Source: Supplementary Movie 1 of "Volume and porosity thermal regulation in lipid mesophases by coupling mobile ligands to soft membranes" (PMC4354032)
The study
The authors make giant unilamellar vesicles from the lipid DOPC (no cells), coat them with cholesterol-anchored DNA tethers that can diffuse in the membrane, and study how vesicles stuck together by this DNA respond to temperature. Half the tethers carry a sticky end, half the complementary one; they can pair within one vesicle (loops) or between two (bridges).

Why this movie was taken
It shows the basic case, one adhering pair taken through cooling and reheating. Top: epifluorescence (40x dry objective), greyscale, showing SYTO9, a dye that fluoresces on double-stranded DNA and so marks the DNA on the membranes; the dye itself is dimmer at higher temperature. The contact area between the vesicles is called the adhesion patch. Bottom: measured temperature against time, with a square marking the current frame; about 40 to 0 °C and back in about 50 min. Snapshots were taken every 1 °C, about 30 s apart. Scale bar 15 µm.

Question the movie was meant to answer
Do the shape of the pair, the adhesion patch and the DNA signal change with temperature, and if so, are changes reversible?

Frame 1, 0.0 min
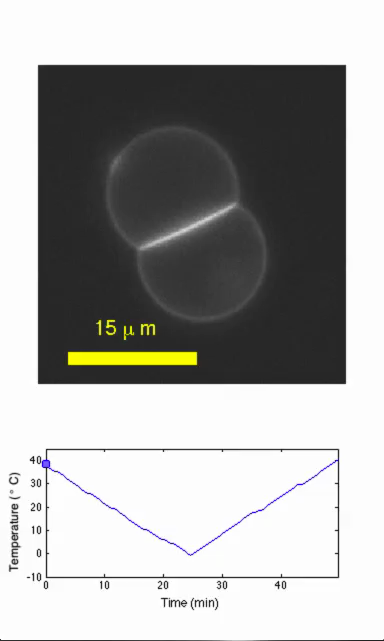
The system is two fluid DOPC vesicles held together by DNA. Cholesterol anchors let the tethers diffuse in each membrane, so complementary sticky ends can pair as loops within one vesicle or as bridges between two. Bridges can form only where the membranes come close, so tethers that bridge become confined to the adhesion patch. Bridging favours a wider patch, but flattening a closed vesicle of nearly fixed volume uses up spare membrane area and eventually raises its tension.

The temperature ramp tests which effect dominates. Cooling stabilises base pairing, in loops as well as bridges, but it also contracts the bilayer more than the enclosed water, leaving less area to deform.

Now, near 38 °C, the pair is firmly adhered. Each vesicle is a truncated sphere about 15 µm across, and they meet at a straight patch about 12–13 µm wide with sharp corners, so both have enough spare area to flatten. SYTO9 is much brighter in the patch than on the free membrane, more than two overlapping membranes would probably give, which suggests bridges have concentrated there, although viewing the patch edge-on adds brightness. The faint outer rims show that double-stranded DNA, in tether stems or loops, remains outside it.

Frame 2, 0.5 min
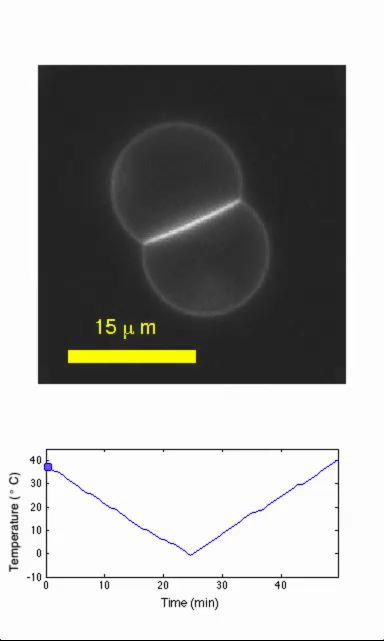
After about 1 °C of cooling, to roughly 37 °C, the pair has not visibly changed its adhesion: the two vesicles keep their truncated-sphere shapes, and the straight patch is still about 12–13 µm wide with sharp corners. They shifted together without separating, as expected if bridges hold them firmly. SYTO9 remains concentrated in the patch, with no clear gain or loss of bridges. A brighter spot on the upper vesicle's free membrane has faded, probably through drift in the fluid membrane or out of focus.

The lack of change does not rule out membrane contraction. Fluid bilayers typically lose about 0.3% of their area per degree, while the starting shape implies roughly 4% more area than a sphere of the same volume. One degree should therefore narrow the patch by only about 2%, too little to establish here, but contraction could use up much of that spare area over the next 10–15 °C.

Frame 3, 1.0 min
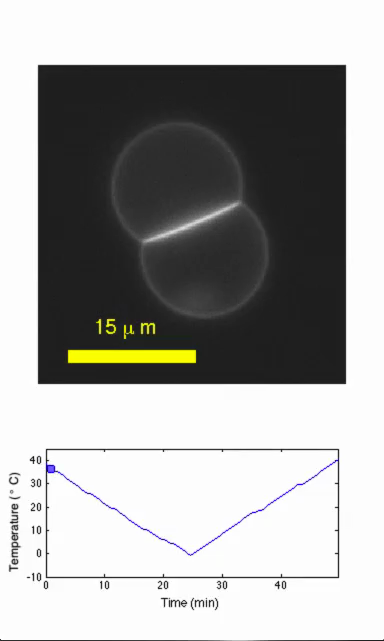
The pair still holds its adhesion geometry after another degree or so of cooling, to about 36 °C. Both vesicles remain truncated spheres, and the patch stays straight, about 12 µm wide and sharp-cornered. They turned by about 2° together, with the patch turning by the same amount, so the pair moved as one body rather than rolling or peeling apart. That much turning in 30 s is probably thermal motion or gentle flow, not a response to temperature.

SYTO9 remains strongly concentrated in the patch relative to the free membranes, with no convincing change in contrast, so there is no sign that bridges are forming or opening in bulk. Tethers may still be exchanging partners at a steady balance, which this signal would not reveal.

The estimated narrowing of about 2% per degree is only around 0.25 µm, close to the measurement error, so membrane contraction is neither shown nor excluded yet.

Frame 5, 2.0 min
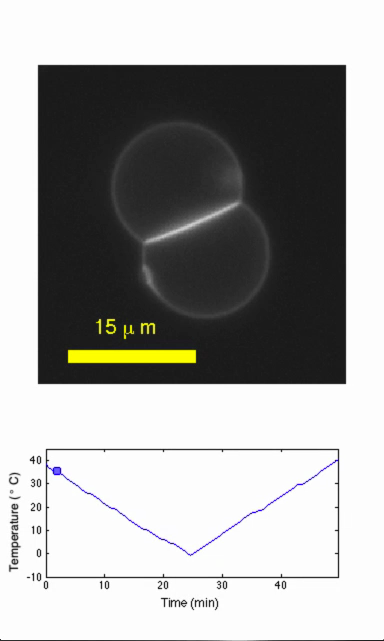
The free membranes are fluid enough for small DNA-rich objects to wander across them, while adhesion between the vesicles begins to ease. A hazy, out-of-focus glow low on the lower vesicle appears to travel about 6 µm around it in a minute, sharpening into an elongated bright spot on the rim near the patch. A similar spot on the upper vesicle's rim came into focus and has since blurred again. That distance suits diffusion of a micron-sized object in a fluid bilayer, although identity between snapshots is not certain. Each spot is probably a small vesicle or membrane fragment carrying tethers, stuck on by its own bridges; a local fold or DNA cluster is also possible. This favours drift and defocus as the explanation for the earlier fading spot, not DNA melting.

At about 35 °C SYTO9 is still concentrated in a nearly straight patch, but a small temperature response is now emerging: the patch has narrowed by about 0.4 µm since the start, to roughly 11.8–12 µm, and the vesicle centres are about 0.3 µm farther apart. The direction is the one membrane contraction predicts.

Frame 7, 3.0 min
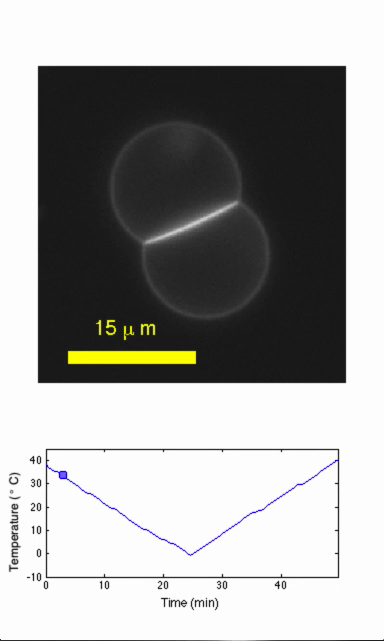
The membranes remain fluid and the adhesion keeps easing slowly while the small DNA-rich objects roam. The lower vesicle's elongated spot left the rim within 30 s, and the flank it had slightly flattened is smoothly round again. That local deformation favours a small vesicle or membrane fragment stuck on by bridges over a simple DNA cluster. Whether it slid out of focus or detached is not visible. The upper vesicle's blurred glow now lies near its far pole; if it is the same object, it moved about 6–7 µm in 30 s and then stayed nearby, the irregular movement expected of diffusion.

The pair tilted by 2–3° and largely turned back, again as one body, which fits thermal rocking. At about 34 °C the patch is nearly straight and about 11.7–11.8 µm wide, with SYTO9 concentrated there. After about 4–5 °C it has narrowed by about 0.5 µm in all and the vesicle centres have moved about 0.4 µm apart, a small but steady change in the direction of membrane contraction. Free contraction of 0.3% per degree would have taken about twice as much, so the bilayers may contract less, or be stretched by adhesion.

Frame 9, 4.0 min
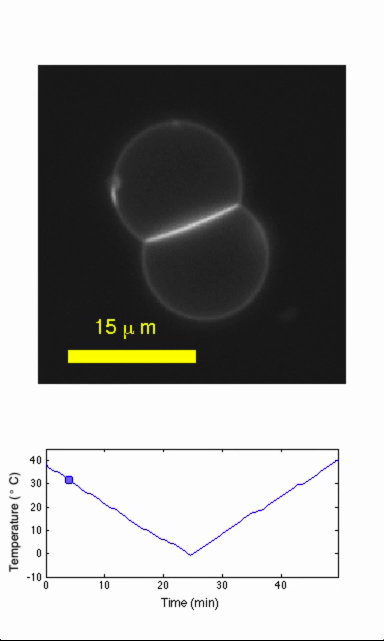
The upper vesicle now carries what looks like a smaller version of the main adhesion. The diffuse glow near its far pole moved about 5 µm toward one flank in 30 s, then about as far again, and came into focus on the rim as a bright segment about 2.5 µm long. The rim is flattened there, with a fainter rounded haze just outside it. A small DNA-coated vesicle or membrane fragment pressed on by bridges would give this pattern, the segment being its own patch, which strengthens that reading over a DNA cluster, if the glow and segment are one object. Its roaming suggests that bridges hold it without pinning it, because their anchors diffuse. A second, tiny spot has appeared at the far pole.

The main pair turned by about 2° as one body. At about 32 °C its patch remains nearly straight, with SYTO9 still concentrated there. It is now about 11.4–11.5 µm wide, roughly 0.8 µm narrower than at the start, and the vesicle centres are 0.7 µm farther apart, so the vesicles are losing contact on cooling. Membrane contraction predicts this direction; stronger base pairing alone would widen the patch.

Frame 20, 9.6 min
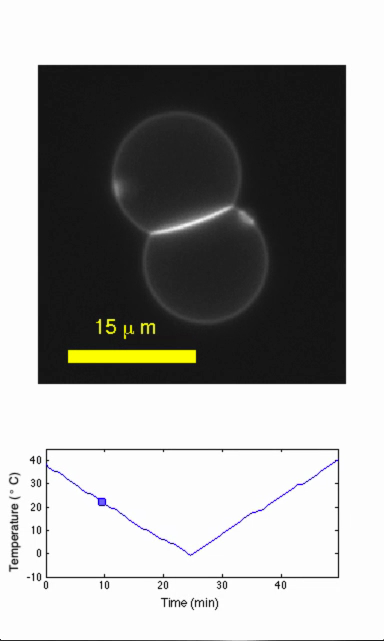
The membranes are now clearly winning against the adhesion: between about 32 and 22 °C the vesicles gradually become rounder. The patch narrows steadily from about 11.4 to 9.7 µm, and the vesicle centres move about 1.6 µm apart, while the radii shrink by only about 0.1 µm. Stronger base pairing alone should widen the patch, so the direction fits the bilayer contracting around nearly constant volume, raising tension and pulling membrane out of the contact. The loss, about 0.18 µm per degree, is faster than at the start.

SYTO9 stays confined to the patch, whose share of the pair's signal holds near 18–19% although it has lost about a quarter of its area. Bridges are therefore probably being crowded into less membrane rather than opening.

The patch bowed only faintly toward the lower vesicle at first and now dips about 0.4 µm into it. The upper vesicle therefore probably has the higher internal pressure; its shape also leaves it less spare area, roughly 1% against 2.5%. Attached DNA-rich objects still roam both free membranes, so the bilayers remain fluid.

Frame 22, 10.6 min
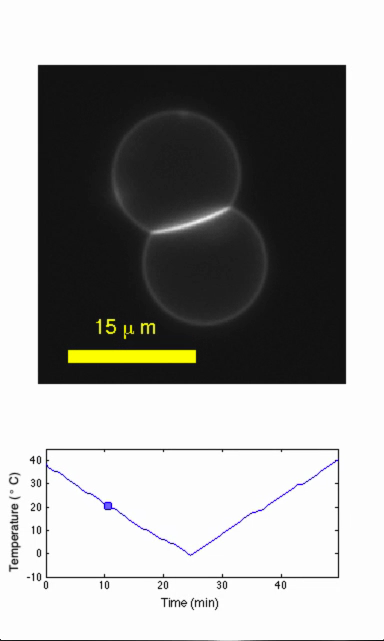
The bilayers keep shrinking and drawing membrane out of the contact: over about 2 °C, from 22 to 20 °C, the patch narrows from about 9.7 to 9.3 µm and the pair lengthens by about 0.3 µm. This is probably faster per degree than before, though two steps cannot prove it. Acceleration is expected, because a smaller patch uses much less spare area, so each further loss costs more width.

The patch still bows into the lower vesicle and SYTO9 stays concentrated in it, with no sign of bridges opening.

The present shape implies that about 1.4% spare area is left on average, roughly 0.7% in the upper vesicle and 2.1% in the lower. Free contraction of 0.3% per degree would have used up more than the whole starting reserve by now. Either DOPC contracts less than assumed, or adhesion is stretching the tensed membrane and offsetting some contraction.

The attached DNA-rich objects remain mobile. The upper vesicle's briefly focused, then blurred; the lower vesicle's left the rim within 30 s, possibly becoming the haze beside the patch.

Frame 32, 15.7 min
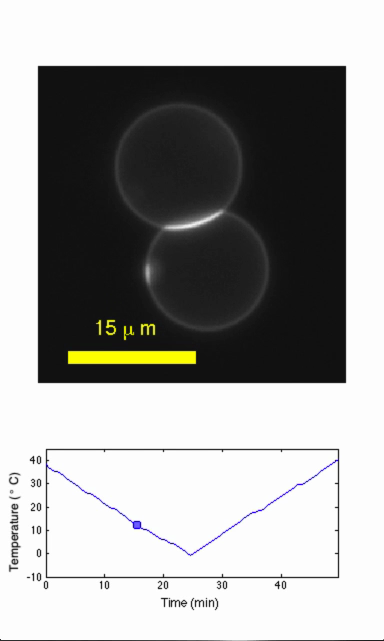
Membrane contraction is now pulling the vesicles out of contact much faster. Between about 20 and 12 °C the patch narrows steadily from 9.3 to about 6.8 µm, and the centres move about 1.6 µm apart with little change in radius. That is about 0.3 µm per degree, roughly 1.6 times the loss seen between 32 and 22 °C, confirming the suspected acceleration. Spare area implied by the shape, averaged over both vesicles, is now only about 0.6%, and almost all of it belongs to the lower vesicle.

The patch bows more deeply into the lower vesicle, by nearly 0.6 µm. The upper vesicle, now practically a full sphere, is therefore probably the tauter and dents its partner.

The patch has lost nearly half its area, yet SYTO9 stays confined to it and bright. Its share of the pair's signal falls only from about 18 to 14%, so most tethers are probably crowded together while a minority leave for the free membrane, where they could re-pair as loops; this signal cannot distinguish loops from unpaired tethers.

On the lower vesicle, the haze beside the patch slides to the flank and sharpens into a rim segment. This favours the DNA-rich object having slid out of focus earlier, not detached, and the membrane still being fluid.

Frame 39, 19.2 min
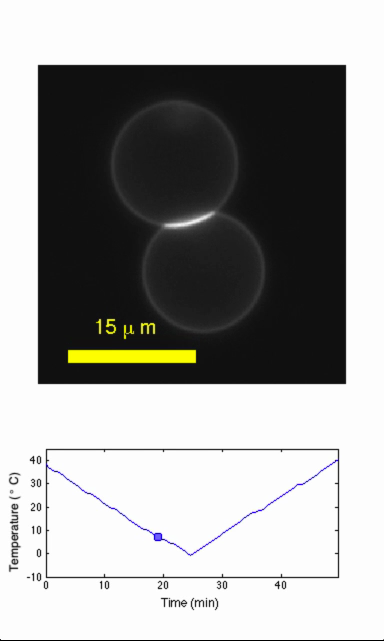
The vesicles keep losing contact, but probably now as taut bags whose membranes resist further loss. From about 12 to 7 °C the patch narrows steadily from 6.8 to about 5.7 µm and the centres move roughly 0.5 µm apart. That is about 0.2 µm per degree, so the earlier acceleration has not continued. Spare area, nearly all in the lower vesicle, drops only from about 0.6 to 0.3% on average, far less than free DOPC contraction over 5 °C would predict (about 1.5%). This strengthens the idea that bridges hold the patch open by stretching the tensed bilayers. Slow water loss could also contribute: the fitted radii shrink by a few tenths of a percent, near the limit of measurement.

The patch still bows into the lower vesicle, and SYTO9 stays bright and confined there, with no sign of bulk melting although the patch has lost nearly a third of its area.

DNA-rich objects still roam both vesicles: the lower one's slides toward the patch and then blurs from view, while the upper one's travels from the flank to the far pole. The membranes therefore remain fluid, as expected well above DOPC's gel transition (about −17 °C).

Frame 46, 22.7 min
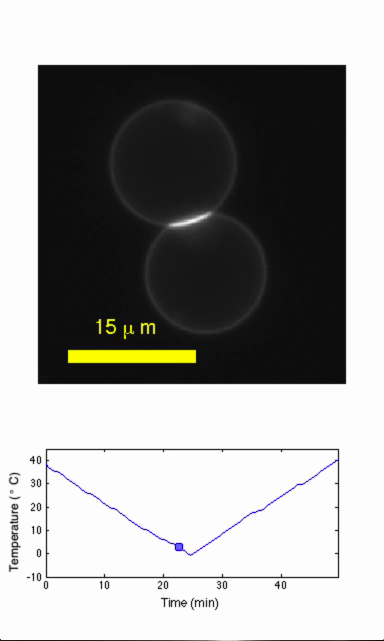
The tense vesicles keep losing contact in small steps, with bridges still holding. As the temperature falls from about 7 to 3 °C, the patch narrows from 5.7 to about 4.7 µm and the centres move roughly 0.4 µm further apart. Both vesicles are now nearly full spheres. Spare area, by the same rough geometry, falls only from about 0.3 to 0.1%, while free DOPC contraction should have consumed about 1.2%. Adhesion therefore probably still stretches both membranes, although slow water loss remains possible.

The patch loses about 30% of its area, yet SYTO9 stays bright there, standing out more strongly from the free membrane than before, and the patch still bows into the lower vesicle. This fits bridges being crowded, with some exchanged for loops, not melting.

On the lower vesicle, a flattened bright segment with a faint rounded outline outside it appears on the rim beside the patch for about 30 s, then blurs into haze near the contact. This supports a small vesicle attached by its own bridges and still mobile near 4 °C. A separate tiny spot comes and goes on the upper vesicle's flank, while the haze at its far pole persists.

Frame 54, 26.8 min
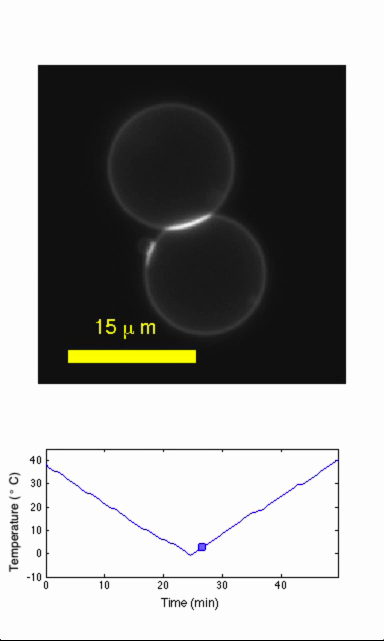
The vesicles reverse their response as soon as cooling becomes warming. Down to just below 0 °C, contracting membranes pull the patch in from 4.7 to about 4 µm or slightly less. Within the first degree of warming it starts to widen, reaching about 5.0 µm near 3 °C as the centres draw about 0.4 µm closer. Pairing should weaken on warming, so the driver is most likely bilayer expansion, which restores spare area for bridges to draw into contact.

The patch is about as wide as at 3 °C during cooling, perhaps 0.3–0.4 µm wider. Slow water loss or extra bridging could explain such a difference, but it is still small. Water loss alone could not produce the turnaround. SYTO9 stays confined to the patch; its share of the pair's signal was lowest at the coldest point, about 11%, and has edged up with the regrowing contact, so tethers follow the contact area rather than driving it.

The bilayers stay fluid even near 0 °C: the upper vesicle's DNA-rich object travels from far pole to flank, then leaves focus. The lower one's haze becomes a 2.7 µm bright segment beneath a faint rounded outline, again resembling a small bridged vesicle.

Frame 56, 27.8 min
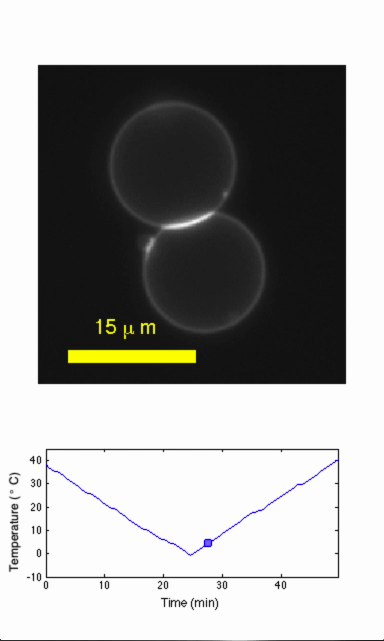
The warming bilayers keep handing area back to the adhesion, so contact regrows in small steps with no visible lag. From about 3 to 5 °C the patch widens from about 5.0 through 5.3 to 5.7 µm and the centres come roughly 0.3 µm closer. The patch is now about 0.6 µm wider than at the same temperature during cooling, up from 0.3–0.4 µm at 3 °C, so hysteresis is real, though it still represents only about 0.1% of membrane area.

SYTO9 stays bright and confined to the growing patch, so there is no sign that bridges are lost. The patch bows somewhat more deeply into the lower vesicle than near 0 °C, so the upper one probably remains the tauter.

On the lower vesicle, the attached object's bright segment briefly lengthens along the rim, then shortens as its rounded outline returns, probably a small bridged vesicle turning or crossing the focal plane. A tiny DNA-rich spot appears at the patch edge and moves about 1.7 µm up the upper vesicle's rim in 30 s, consistent with diffusion in a fluid membrane.

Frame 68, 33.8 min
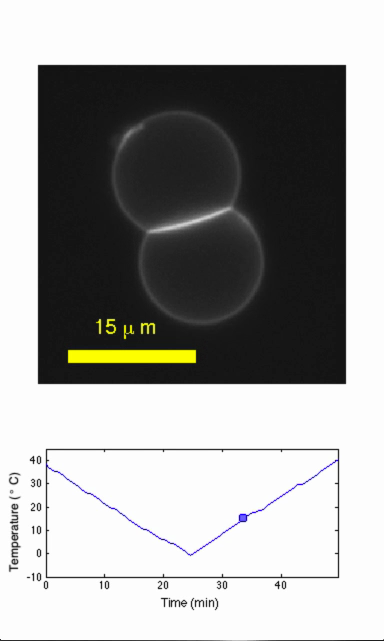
The warming bilayers are feeding area back into the contact at a nearly steady rate. From about 5 to 15 °C the patch widens from roughly 5.7 to 9.7 µm, the centres move about 2.3 µm closer, and the vesicles return to truncated spheres. The patch also flattens, so their pressures are probably becoming more equal.

Hysteresis is now large: at this temperature during cooling the patch was only about 7.8 µm wide. The difference implies roughly 0.75% more spare area, which about 1% water loss could supply without visibly changing the radius. The shape fits favour that: visible membrane area is the same as during cooling to within about 0.3%, while enclosed volume comes out roughly 1% smaller, although systematic fitting error could be as large.

SYTO9 stays confined to the patch as its area grows nearly threefold. Its contrast with the free membrane falls while its share of the pair's signal rises from about 12 to 15–16%, which fits bridges spreading out and more tethers joining, not melting. That share is no higher than at this temperature during cooling, which gives no support to extra bridging formed in the cold.

The upper vesicle's attached object leaves the far pole, probably becomes the faint disc crossing its face, then sharpens on the flank as an elongated bright segment. This supports a small bridged vesicle sliding out of focus on a fluid membrane.

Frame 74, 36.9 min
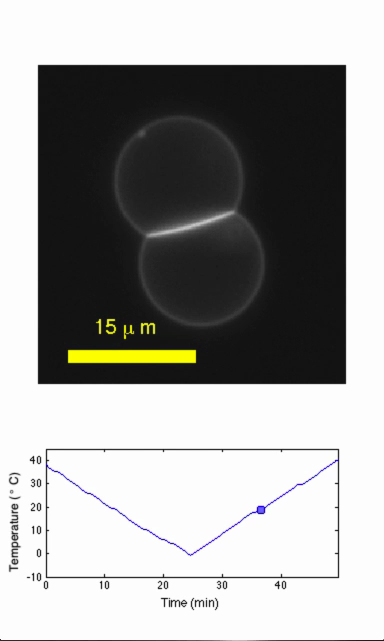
The warming bilayers still give area back to the contact, but each degree now buys less width. From about 15 to 19 °C the patch widens only from roughly 9.7 to 10.3 µm and the pair shortens by about 0.4 µm. Heating slowed near 18–19 °C, and a large patch also needs much more spare area per added micrometre. This is the geometric reverse of the acceleration seen during cooling, so the slowdown need not mean weaker bridging.

The patch remains about 1.5 µm wider than at 19 °C during cooling, equivalent to roughly 0.85% extra spare area, much as at 15 °C. That steady offset fits water lost earlier. Extra bridging is not excluded, but the patch holds no larger a share of the pair's SYTO9 than it did at this temperature during cooling.

SYTO9 stays confined to the patch, without a clear further change. On the lower vesicle, a DNA-rich object slides from beside the patch to the flank, sharpens there as a bright segment, then fades back toward the contact as haze. The upper vesicle's segment shrinks to a spot and leaves focus within a minute, so the membranes remain fluid.

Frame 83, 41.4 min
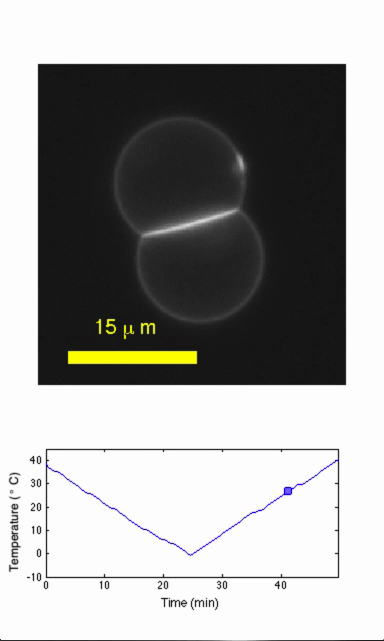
Once heating resumes past the slow stretch near 19 °C, the expanding bilayers again feed membrane into the contact. By about 27 °C the patch has widened steadily from roughly 10.3 to 11.2 µm and the centres are about 0.8 µm closer, with little change in radius. The shape implies about 0.1% more spare area per degree, less than the roughly 0.16% per degree lost over the same range during cooling, so the two paths are converging.

The patch is now only about 0.5 µm wider than at 27 °C during cooling, equal to about 0.4% extra area, half the offset at 19 °C. A lasting water loss would keep that offset, so any lost water is probably being regained, or another slow process is relaxing. The patch is almost flat again, so the vesicles' pressures are probably nearly equal. SYTO9 stays confined there, with no sign of bulk bridge melting.

On the upper vesicle, a DNA-rich object emerges as haze near the far pole, sharpens into a bright segment and slides toward the patch, dimpling the rim as a small bridged vesicle might.

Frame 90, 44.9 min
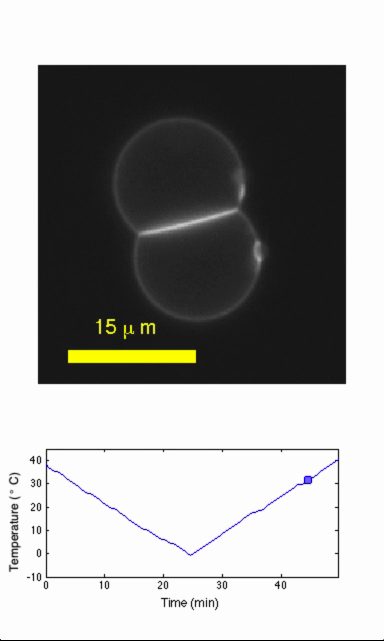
The expanding bilayers keep adding area to the contact, now in steps too small to resolve singly. Between about 27 and 32 °C, with heating pausing near 30 °C, the nearly straight patch widens from roughly 11.2 to 11.5 µm and the pair shortens by about 0.3 µm. SYTO9 stays confined to the patch, so bulk bridge melting is still not seen.

During cooling the patch had the same width at this temperature, so the hysteresis has closed. The extra spare area carried up from the cold was therefore temporary. Water lost while the vesicles were taut and since regained would fit, as would slow relaxation of hidden membrane area; extra bridging formed in the cold is less likely, because the patch never held a larger share of SYTO9 on the way up.

On the lower vesicle, haze near the patch slides down the flank, then partly back, and sharpens into a bright segment backed by a closed outline and flattening the rim. This is among the clearest signs yet of a small vesicle held by its own bridges. The upper vesicle's object blurs, refocuses and nears the patch without joining it.

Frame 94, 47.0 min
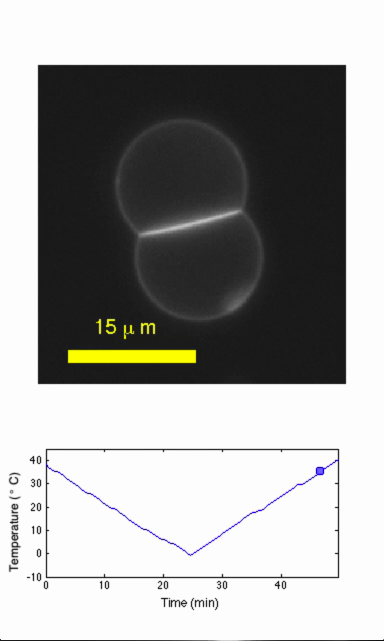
The expanding bilayers now restore the contact along the same path it took during cooling. From about 32 to 36 °C the patch widens from roughly 11.5 to 11.9 µm and the pair shortens by about 0.3 µm. The patch was equally wide near 36 °C on the way down, so no hysteresis remains in the width. That argues against a lasting water loss, although water lost in the cold and since regained could still explain the earlier offset. SYTO9 stays confined to the nearly straight patch, so bulk bridge melting is still not seen.

The attached DNA-rich objects remain mobile. The upper vesicle's moves about 6 µm away from the patch in 30 s, denting the rim as it refocuses, then slides toward the far pole and leaves focus. The adhesion therefore did not capture it. The lower vesicle's shifts toward the patch, then back down the flank, probably blurring as it crosses the focal plane.

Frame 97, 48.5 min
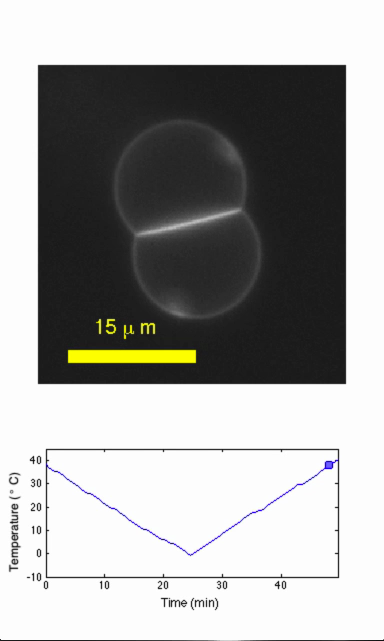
The pair has closed the thermal loop: back near its starting temperature of about 38 °C, the expanded bilayers have restored essentially the original contact. From 36 to 38 °C the nearly straight, sharp-cornered patch widens from roughly 11.9 to 12.2 µm, and the vesicles are again truncated spheres. This matches the roughly 12.2 µm seen at the start, so the shape change is reversible within measurement error, despite the hysteresis at intermediate temperatures. It also leaves little room for substantial net water loss.

SYTO9 remains confined to the patch, with about the same share of the pair's signal as at the start, so enough bridges persist to hold it wide even when warm; bulk melting of the sticky ends is not seen.

The lower vesicle's attached object slides about 7 µm past the far pole toward the other flank in 1.5 min. On the upper vesicle, a bright segment appears on the rim, denting it, then becomes haze farther from the patch within 30 s, again fitting small bridged vesicles roaming fluid membranes.

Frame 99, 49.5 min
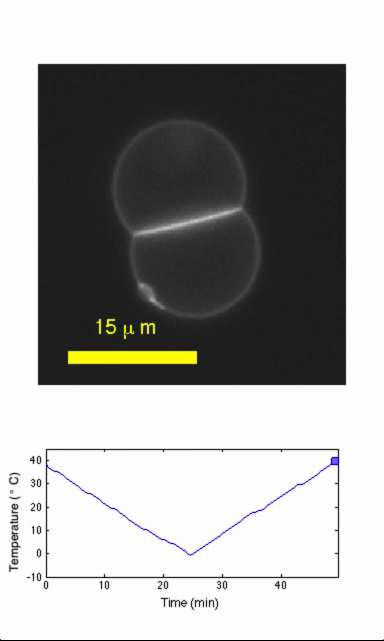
The warmest stretch of the ramp, near 40 °C and slightly above the starting temperature, leaves the pair firmly adhered. The patch stays nearly straight and sharp-cornered and widens from about 12.2 to 12.5 µm, a small gain but in the direction bilayer expansion predicts. SYTO9 remains confined there, so many bridges still hold and bulk melting is absent. Across the whole cycle, bilayer area rather than DNA pairing strength therefore probably set the patch size, reversibly.

The lower vesicle's attached object slides about 5 µm from near the far pole to the flank in 30 s, then about 1–1.5 µm back. In focus, its closed outline bulges about 1 µm inside the host's rim, later with a bright tail along the membrane. A small bridged vesicle sinking into a membrane with ample spare area would look like this, though a fold or inner vesicle is possible. The upper vesicle's object fades to haze near the far pole, so both membranes remain fluid.

